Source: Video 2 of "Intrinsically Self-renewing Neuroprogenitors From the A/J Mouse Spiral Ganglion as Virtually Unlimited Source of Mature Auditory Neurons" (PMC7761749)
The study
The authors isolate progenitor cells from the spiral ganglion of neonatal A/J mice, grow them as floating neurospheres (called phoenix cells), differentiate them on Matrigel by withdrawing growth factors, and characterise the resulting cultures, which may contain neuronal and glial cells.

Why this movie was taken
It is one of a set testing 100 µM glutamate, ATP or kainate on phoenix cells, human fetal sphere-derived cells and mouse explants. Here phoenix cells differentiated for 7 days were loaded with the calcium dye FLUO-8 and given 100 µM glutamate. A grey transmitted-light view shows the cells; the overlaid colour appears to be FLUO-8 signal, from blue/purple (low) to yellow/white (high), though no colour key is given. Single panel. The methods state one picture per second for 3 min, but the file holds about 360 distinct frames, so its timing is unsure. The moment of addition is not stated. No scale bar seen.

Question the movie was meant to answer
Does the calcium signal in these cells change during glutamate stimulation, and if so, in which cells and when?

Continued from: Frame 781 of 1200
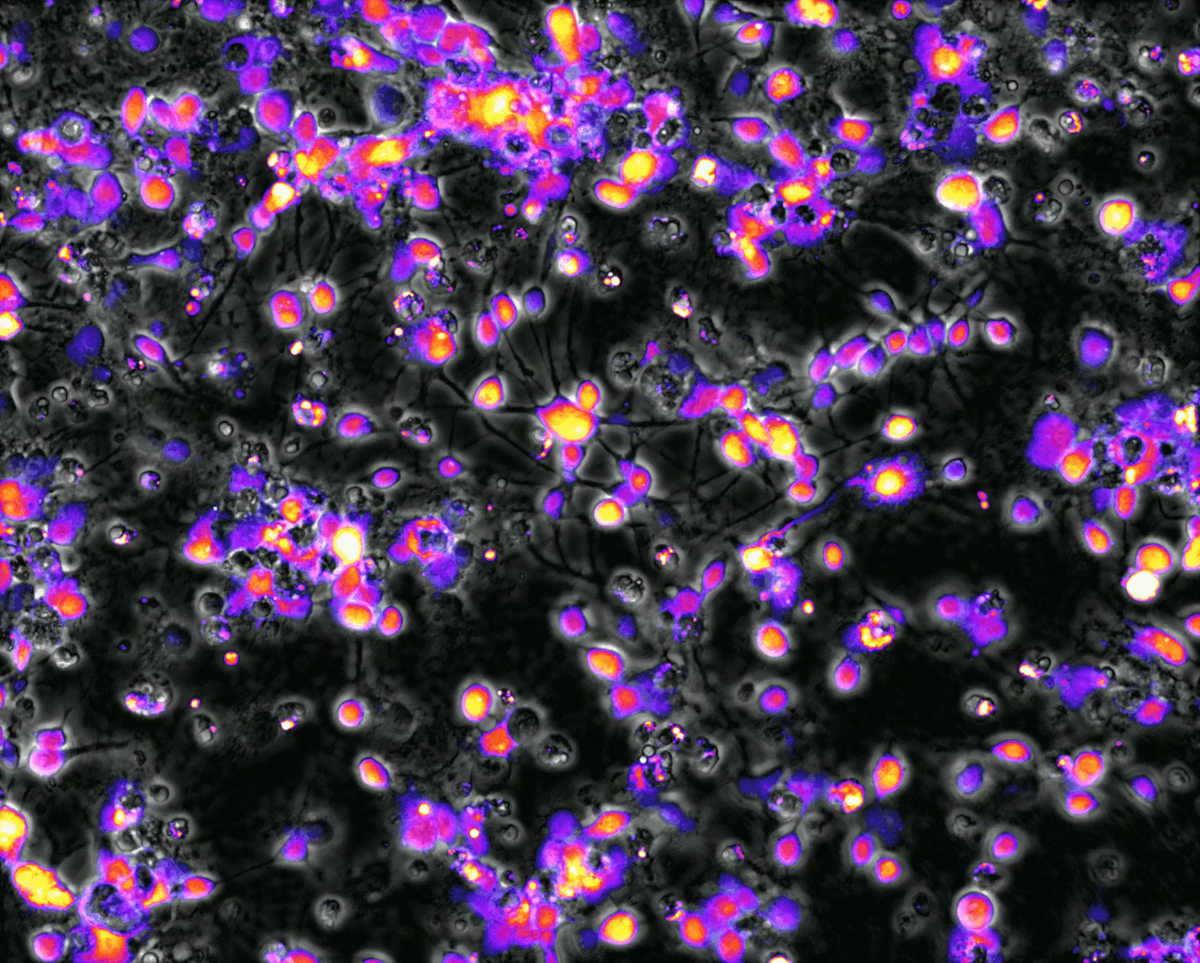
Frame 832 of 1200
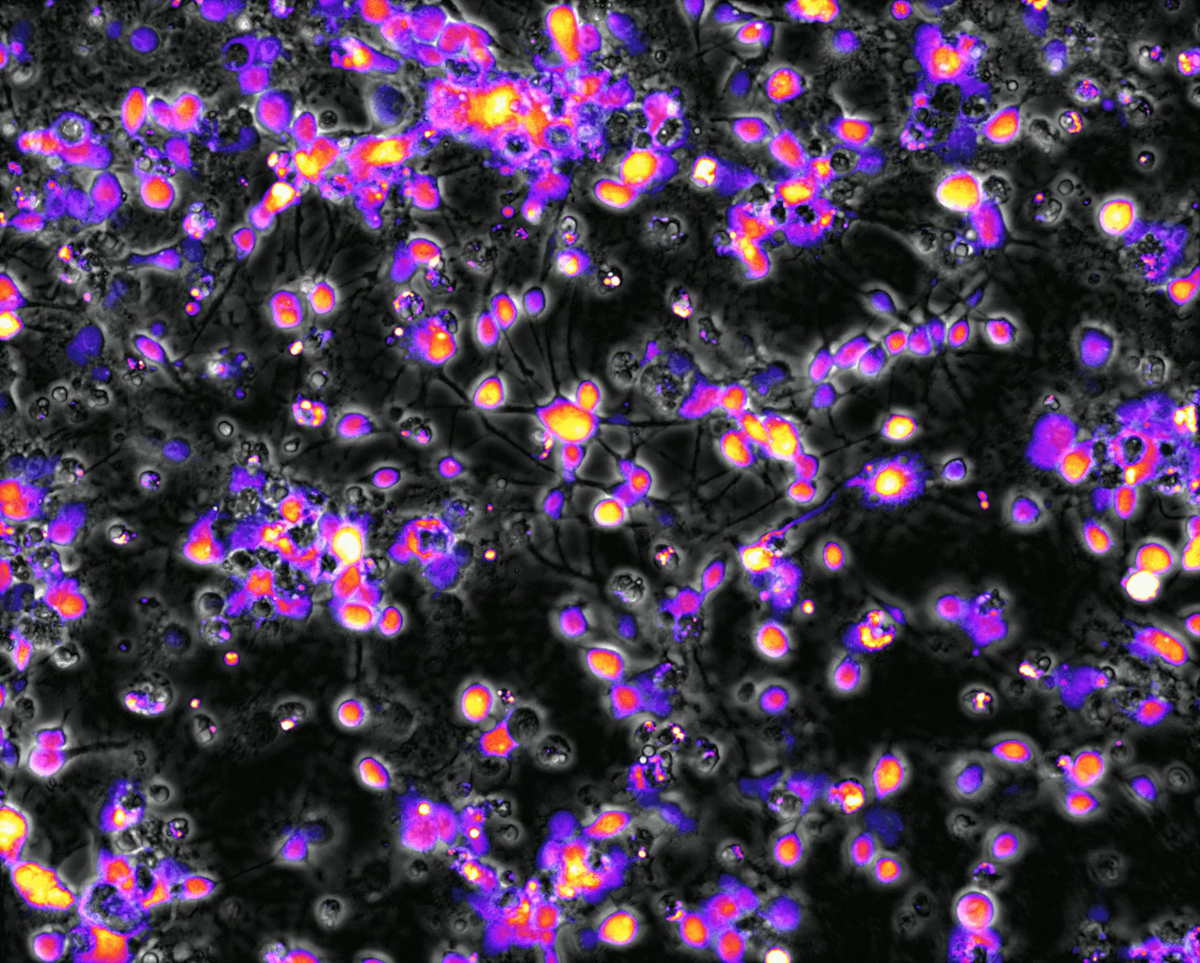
The culture keeps its raised-calcium plateau: the hub, the somata to its right and the process-bearing chain hold their FLUO-8 signal within flicker. The very late oval soma above the hub climbs further after its first appearance, and the small lower-right soma also steps up again. Both are therefore continuing to gain calcium, not showing one brief transient, as slow store release or gradual depolarisation could produce.

None of the responders visibly oscillates from picture to picture. In many glial cells, metabotropic receptors or ATP produce store release that decays or repeats as spikes, so steady elevation leans toward continuing entry through the membrane or slowed clearance, though spikes falling between pictures would be missed. Sustained calcium of this kind can injure neurons, but the somata show no clear swelling and their processes remain in place. Without a washout or a blocker, the movie cannot tell continued receptor drive from failing calcium removal.

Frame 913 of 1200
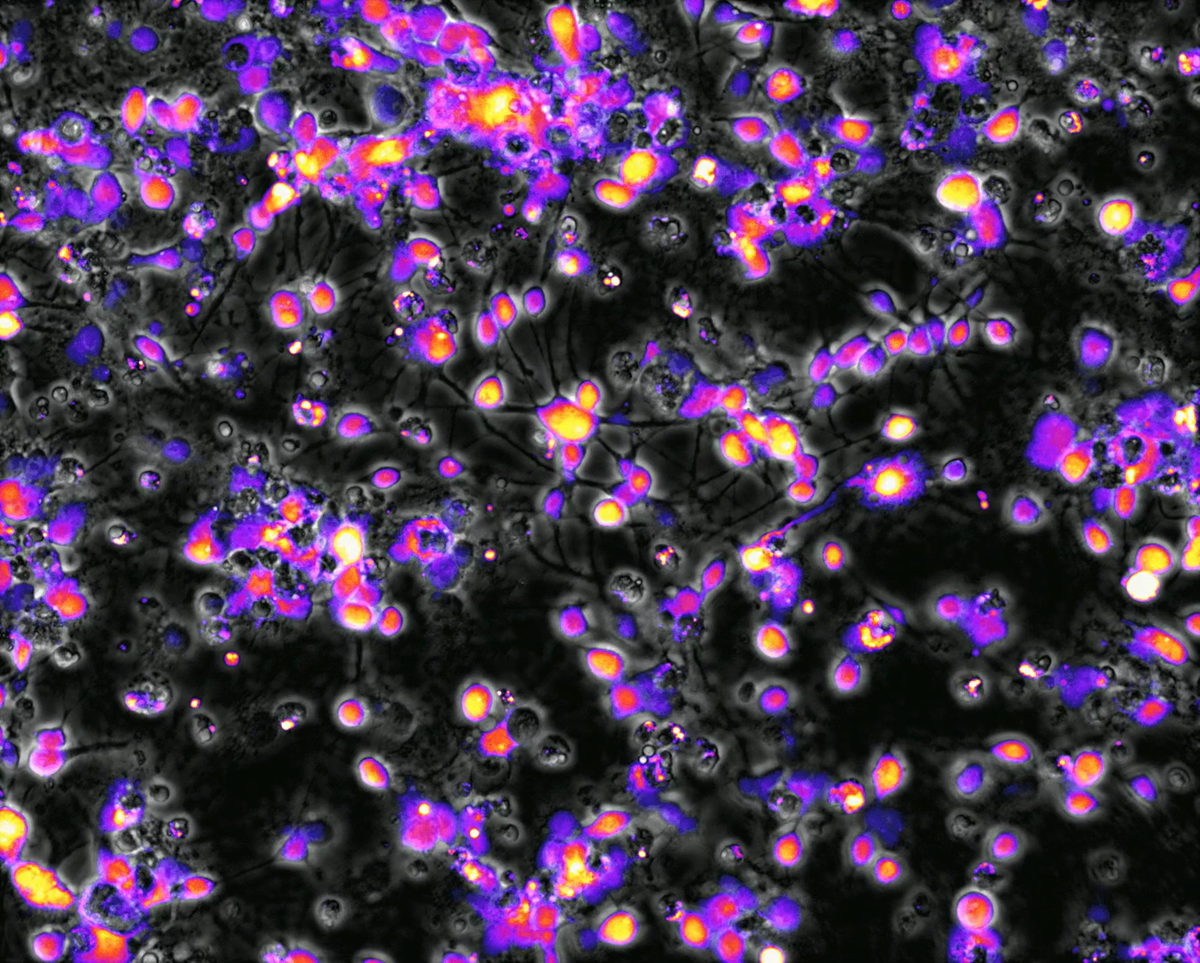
The culture still holds its raised-calcium plateau, but one soma is now recovering. The smooth, rounded cell to the left of the large upper cluster loses FLUO-8 signal in both new pictures of this interval, ending about a quarter below its earlier level, while the brighter cells below and beside it fall much less. Glutamate draining from the dish should lower neighbours together, so this decline more likely belongs to the cell itself: channel inactivation or receptor desensitisation may be reducing calcium entry, letting its pumps catch up. Dye leakage remains possible, although its outline stays intact.

The spiky-edged cell goes the opposite way. Its halo and the process between it and a responding soma gain signal step by step, so it is a slow responder, or a cell slowly losing control of its calcium. The hub, the somata to its right and the process-bearing chain are essentially unchanged, and no new cell clearly joins. Opposite slow trends within a lasting plateau suggest that cells differ in calcium handling as well as in how readily they respond.

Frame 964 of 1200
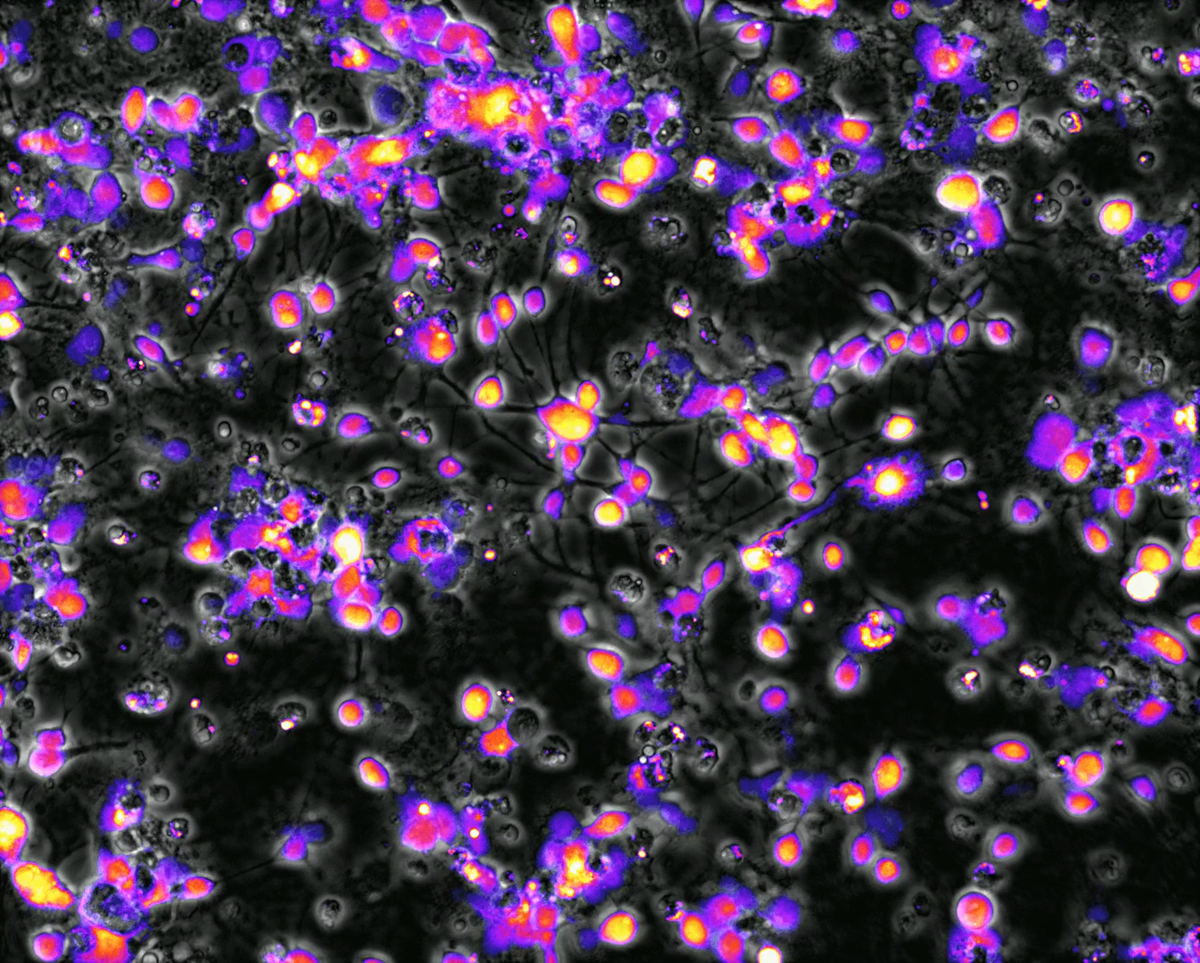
The culture holds its raised-calcium plateau, with no clear recruitment in this interval: the hub, the somata to its right and the process-bearing chain keep their FLUO-8 signal within flicker. The rounded cell left of the upper cluster falls again, by about a sixth in the one new picture, so it is still recovering and has not settled at a new balance between calcium entry and removal.

The spiky-edged cell continues its slow gain, with a bright centre and a widening halo. A cell with a ruptured membrane would quickly lose dye, so this weakens the injury reading, at least in the sense of membrane rupture; slow calcium entry or a lasting overload remain possible. The labelled process beside it is continuous with a responding soma next to a bright granular body, and its signal weakens near the spiky-edged cell, so it may belong to that soma. No calcium wave is visible along the process, and it does not bead or retract as processes often do in severe excitotoxic injury.

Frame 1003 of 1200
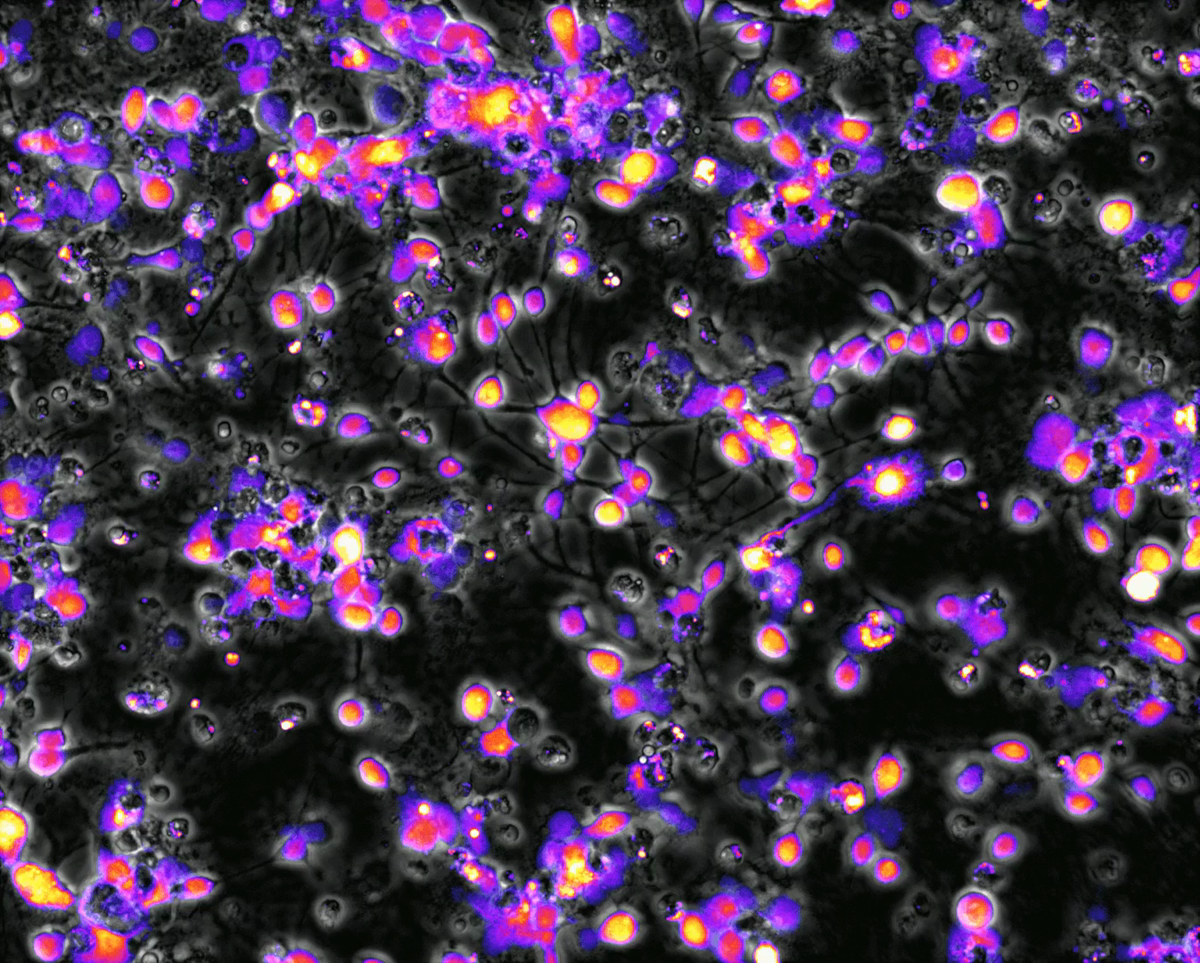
The culture still holds its raised-calcium plateau, and in this interval's single new picture no cell clearly joins. The hub, the somata to its right and the process-bearing chain stay at their levels. The rounded cell left of the upper cluster continues its decline, though more slowly, and the spiky-edged cell's halo gains a little more.

Saturation of the dye or display could hide changes in the brightest somata, but most cells at intermediate FLUO-8 levels are equally steady. This suggests that in most responders, calcium influx or release really is balanced by removal. In other neurons, toxic glutamate exposure can lead to a delayed second calcium climb as mitochondria and pumps fail. Only the spiky-edged cell and a few others show anything like a slow climb; no widespread one is visible thirteen pictures after the first responses, and the somata keep their outlines. That failure often takes many minutes, so its absence says little about later survival.

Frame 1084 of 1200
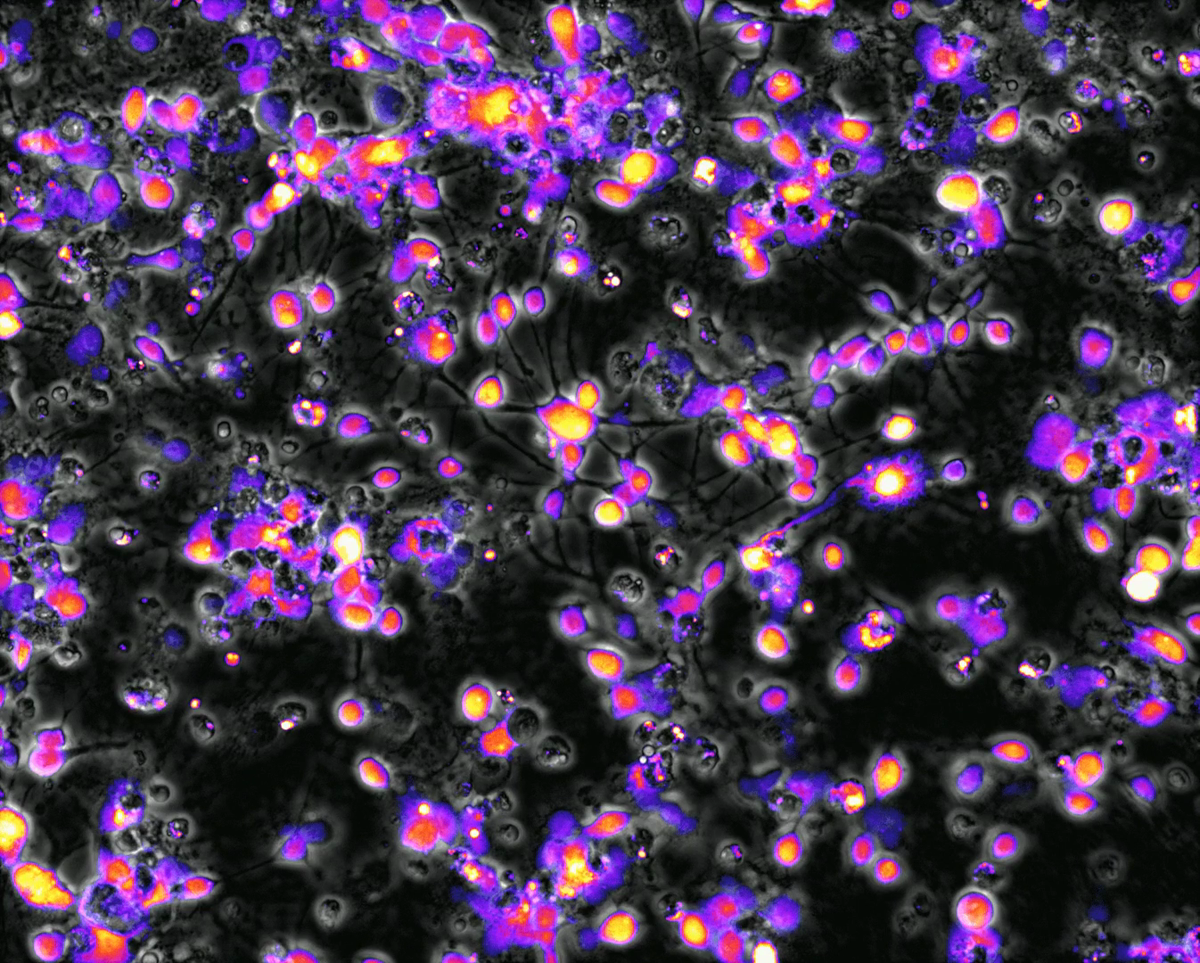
The culture continues its raised-calcium plateau: no cell clearly joins, and the hub, the somata to its right and the process-bearing chain keep their FLUO-8 levels, still without visible swelling or loss of processes. Influx or release and removal therefore probably remain matched in most cells. The right side of the large upper cluster eases further, and the rounded cell to its left loses a little more, so the partial recoveries stay local.

The hub's thin processes show almost no FLUO-8 signal even while its soma stays bright. They may hold too little dye to register, so the movie cannot say whether calcium enters along the processes, at the soma or both.

The rounded granular body with bright fragments that once lay over a lower-right soma keeps drifting through the cell-free gap beyond it, on a nearly straight course. That fits a detached dying cell or debris carried in the fluid; the soma it left behind keeps its own raised signal, so this is not a calcium response.

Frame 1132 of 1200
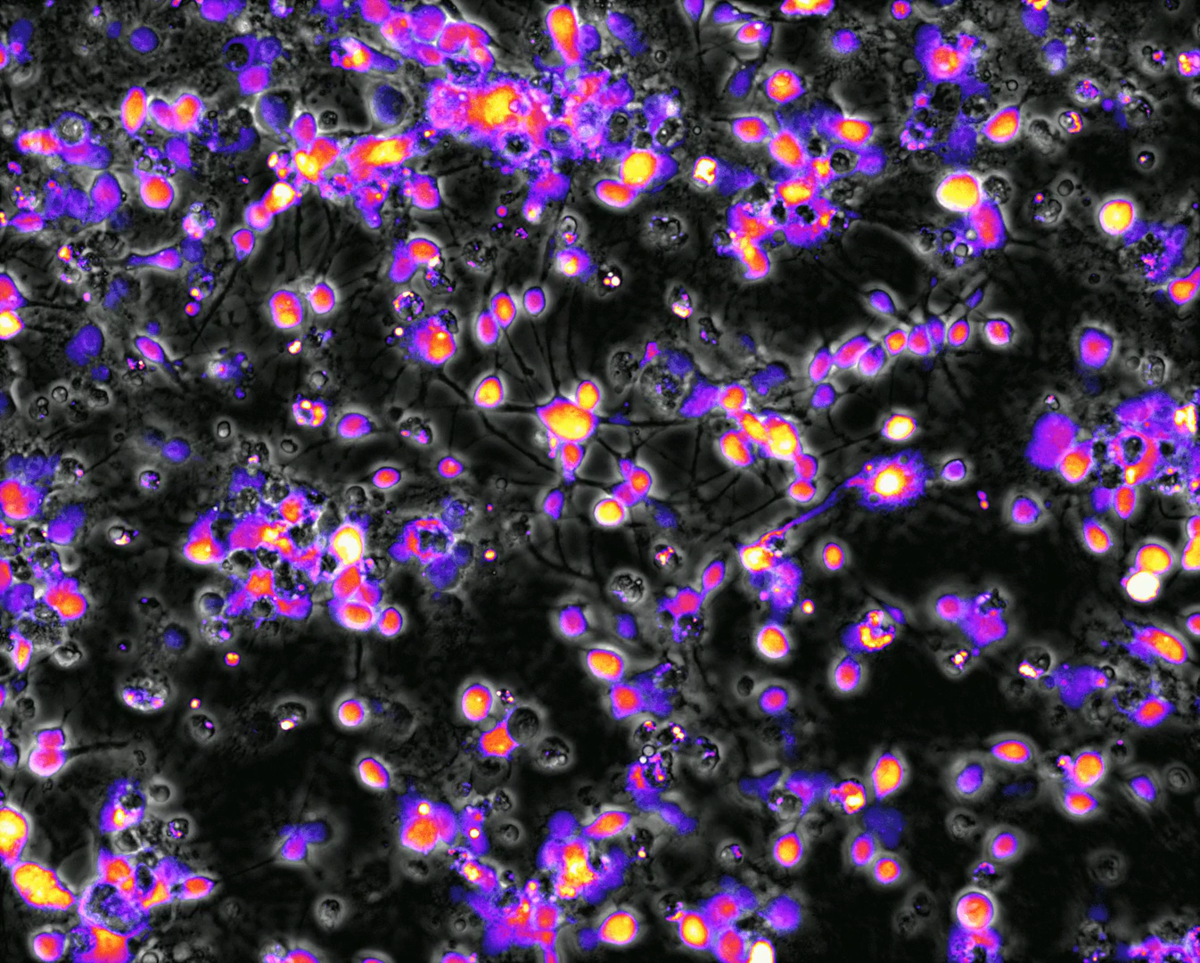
The culture stays on its raised-calcium plateau: no cell clearly joins or recovers in this interval's single new picture, and the hub, the somata to its right and the process-bearing chain keep their FLUO-8 levels. Somata and processes remain intact, so calcium entry or release probably still matches removal in most cells. The rounded cell left of the upper cluster stops falling, well below its peak, which suggests a new balance. A cell right of that cluster, which had lost most of its gain, has regained a little, so its partial recovery was not a one-way loss of dye.

The small somata of the chain sit close together, yet none shows a separate rise or fall, and no event passes between them. Any synapses or junctions linking them are therefore not producing visible lasting calcium changes now, though transients between pictures or on top of already raised calcium could be missed. With little of the movie left and no general recovery phase, whether these cells can return to their resting calcium is still untested. The rounded granular body keeps drifting, which fits loose debris.

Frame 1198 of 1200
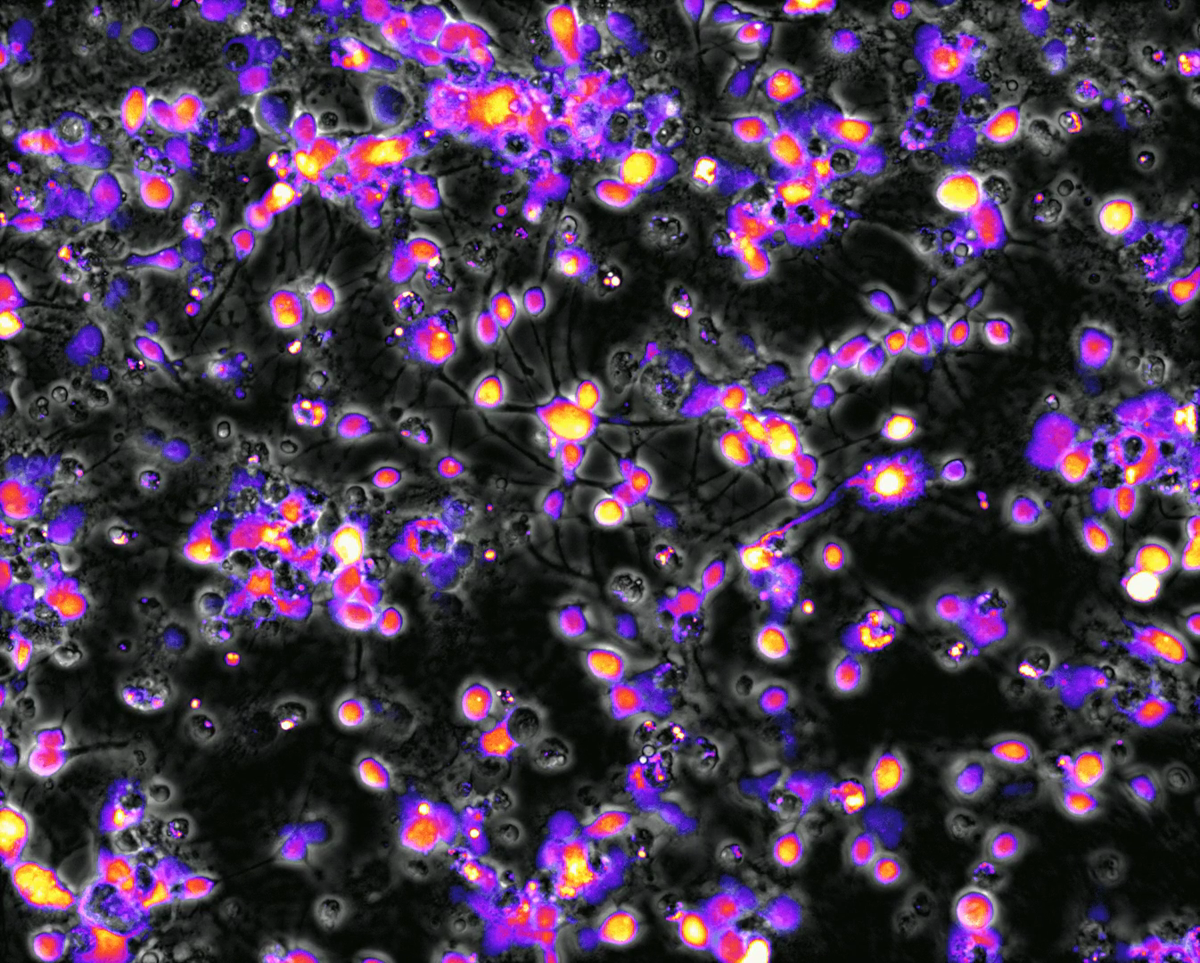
The culture ends the movie still on its raised-calcium plateau: no cell clearly joins or recovers in the last picture, and the hub, the somata to its right, the process-bearing chain and the spiky-edged cell keep their FLUO-8 levels, with somata and processes intact. Bright granular bodies shift, including one at the lower edge and the one drifting among the lower-right cells, again fitting loose debris.

Over the whole recording, calcium rose after a quiet baseline, in staggered steps from the lower right toward the upper left, in both compact, neuron-like somata and flatter, possibly glial cells, and mostly stayed up. Some clusters and single cells partly recovered, and a few, including the spiky-edged cell, gained slowly to the end. That fits continuing drive with slow or balanced clearance, perhaps reinforced by ATP between neighbours. The companion kainate recording shows no comparable rise, so AMPA or kainate receptors need not be the route. Without a marked addition time, a vehicle control, receptor blockers or washout, the movie cannot prove that glutamate was the trigger, name the receptors, or show whether the cells can recover.

